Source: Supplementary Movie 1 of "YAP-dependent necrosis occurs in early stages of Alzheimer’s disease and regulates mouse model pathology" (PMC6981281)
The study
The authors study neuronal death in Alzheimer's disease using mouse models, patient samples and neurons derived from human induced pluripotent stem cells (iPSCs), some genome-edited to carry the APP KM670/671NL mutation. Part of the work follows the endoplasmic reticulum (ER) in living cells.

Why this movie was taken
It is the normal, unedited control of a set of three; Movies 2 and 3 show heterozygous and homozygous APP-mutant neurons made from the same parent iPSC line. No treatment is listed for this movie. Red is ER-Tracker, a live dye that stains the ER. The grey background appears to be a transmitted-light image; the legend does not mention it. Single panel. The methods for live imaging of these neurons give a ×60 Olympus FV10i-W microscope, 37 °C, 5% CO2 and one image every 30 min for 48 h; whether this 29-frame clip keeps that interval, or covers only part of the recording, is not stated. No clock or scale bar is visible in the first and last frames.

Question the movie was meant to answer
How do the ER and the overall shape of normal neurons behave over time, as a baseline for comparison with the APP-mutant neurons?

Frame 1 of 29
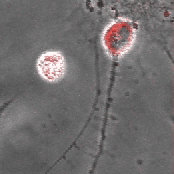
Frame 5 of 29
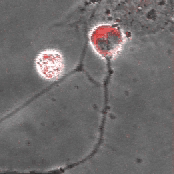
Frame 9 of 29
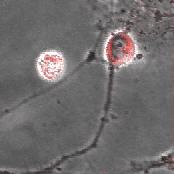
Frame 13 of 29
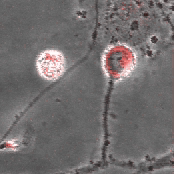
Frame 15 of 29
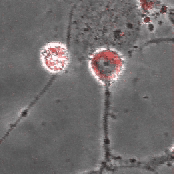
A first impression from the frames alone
The dense ER swings like a pendulum: flank to far pole to opposite flank, then back again. Seen: the densest ER-Tracker lies on one flank in frame 1, at the pole opposite the neurite in frame 5 and on the other flank in frames 7-9. After a ring-like, less polarised stage (frames 9-11) it is again on that second flank in frames 12-13, then returns through the far pole (15-19) to the original flank (20-21). Successive positions are mostly adjacent, so this looks like a slow ordered sweep with a reversal rather than random reshuffling. Established: nuclei and surrounding organelles can rotate under microtubule motors in other cells. Inference: the nucleus-ER-centrosome assembly may rotate back and forth in this neuron, which would be unusual in a cell anchored by a neurite. Whole-cell rolling and refocusing remain alternatives.

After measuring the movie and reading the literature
ER cap swings once, then half-returns
In one healthy human stem-cell-derived neuron (1 of 1 followed in this movie), the thick crescent of endoplasmic reticulum turned from one side of the cell body, past the pole opposite the neurite, to the other side over a few frames, thinned to a ring, and then settled back near the pole: one swing and a partial return, not a pendulum.

First, what went against the claim. A pendulum needs a full return; there is none by frame 21 in the one cell followed, steps show no persistence over frames 1-21, and 0 of 5 other movies show a swing with return. The tests of mechanism (nuclear and centrosome markers, z-stacks, motor inhibition) cannot be run on this movie, and automatic nucleus tracking failed.

What is seen, in 1 of 1 neurons: a round soma with one thick neurite carries a crescent of ER beside a red-free area that is presumably the nucleus. I traced the soma on the phase halo and measured the ER angle from the neurite base. The crescent sits on one flank in frames 1-5 (215-243 deg, where 180 is the far pole), passes the pole in frames 6-7 (198, 158) and reaches the other flank at frame 8 (112). In frames 6-8 the angular profile rotates almost intact, by 50 and then 40 deg. Error there is under 10 deg, focus is steady, and an artificial rotation is read back. In frames 9-11 the crescent flattens to a ring and the profile no longer fits rotation.

The return is partial. From frame 12 to 19 the crescent rests near the pole (147-170 deg); one 40-deg step reaches 197 at frame 20, then it falls back to 180 and below. Frame order is far smoother than shuffled, but any slow drift would pass that test.

What moves is inferred. My preferred reading is that an off-centre nucleus shifts or turns and the ER fills the space it leaves. A nucleolus-like spot seems to travel the same way in frames 7-11, by eye. Against this, a dark particle at the cell surface turns the same way by about 70 deg in frames 1-10 and snaps back at frame 11 as the ER trend breaks, which favours rolling or twisting of the soma. The neurite base hardly moves and the ER turns further, so rolling alone fits less well, but it is not excluded.

A second normal neuron, in Movie 10, makes a mostly one-way turn and stays put. Movie 16 gave no clear swing; Movies 2, 3 and 7 were not scorable. A dead cell in Movie 3 also drifted in angle as it degraded.

The paper uses these movies for ER ballooning; I found no mention of ER turning in the text, Figs 6 and 10 or the supplements searched. Nuclear rotation in live migrating granule neurons is described. This is a possible further example of a known behaviour, in one cell, of modest interest. A nuclear dye and z-stacks every few minutes would settle it.

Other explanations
1. Rolling or twisting of the whole soma, about 30%. For: a dark particle touching or close to the soma turns the same way, 36 to -36 deg in f1-10 (135 to 75 deg relative to the neurite), and jumps back to +2 deg at f11, just when the ER trend breaks. Against: the ER centroid turns about 200 deg (about 105 deg over the firm part f5-8, when the particle turns about 20); the neurite base stays within 249-273 deg in f1-10; the particle may be riding on the neighbouring debris-covered cell. Not excluded.
2. Change of optical section, or the halo hiding red, about 7%. For: one plane only; polarity and red intensity fall together in f8-11. Against: flat sharpness and rotated profiles stay similar in f6-8. It could explain the ring stage, hardly the swing.
3. Random reshuffling of ER, about 3%. Against: path far below shuffled order, though slow drift would also pass.
A periodic oscillator is not supported: one turn, one partial return, no second cycle.

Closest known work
Nearest opened: PMC11310688, Nesprin-2 in nuclear migration of mouse cerebellar granule neurons. It scores nuclear rotations over 10 deg in live neurons, finds them decreased in Nesprin-2 mutants, and cites Wu et al. 2018 that kinesin-1 generates nuclear rotation. Same: nucleus turning inside a young neuron. Different: migrating mouse cells, nucleus rather than ER. Left as new, if real: a large ER-crescent turn with partial return in a human iPSC neuron attached by a neurite, in one cell. Wu et al. 2018 was not found or opened.
PMC3972233 (opened), glioma cells on stripes: dynein-dependent back-and-forth nuclear migration. Same: reversing nuclear movement. Different: linear shuttling in glioma cells. Its reference list includes Levy & Holzbaur 2008, dynein and nuclear rotation in fibroblasts (not opened).
PMC13015778 (opened), review of cargo rotation and transport on microtubules; background only.
Eight title/abstract searches found no paper on an ER crescent swinging in iPSC neurons.

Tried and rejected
First segmentation (red-mask convex hull) drifted off the soma and included the attached particle; replaced by phase-halo tracing. Automatic particle tracking locked onto debris in f6-10 and was redone with seeds placed by eye. Automatic nucleus and nucleolus finder gave jumping positions; not used. It therefore does not support the nuclear reading. A dead cell in Movie 3 as a static control stayed at 175-180 deg for five frames (f5-9) but wandered to 138-222 deg later as it degraded, so smooth angle change of some tens of degrees can occur without active turning, especially at low polarity. Movie 16's neuron had too much halo and saturation for a reliable angle, with one 180-deg outlier frame. Step-persistence test came out against a pendulum.

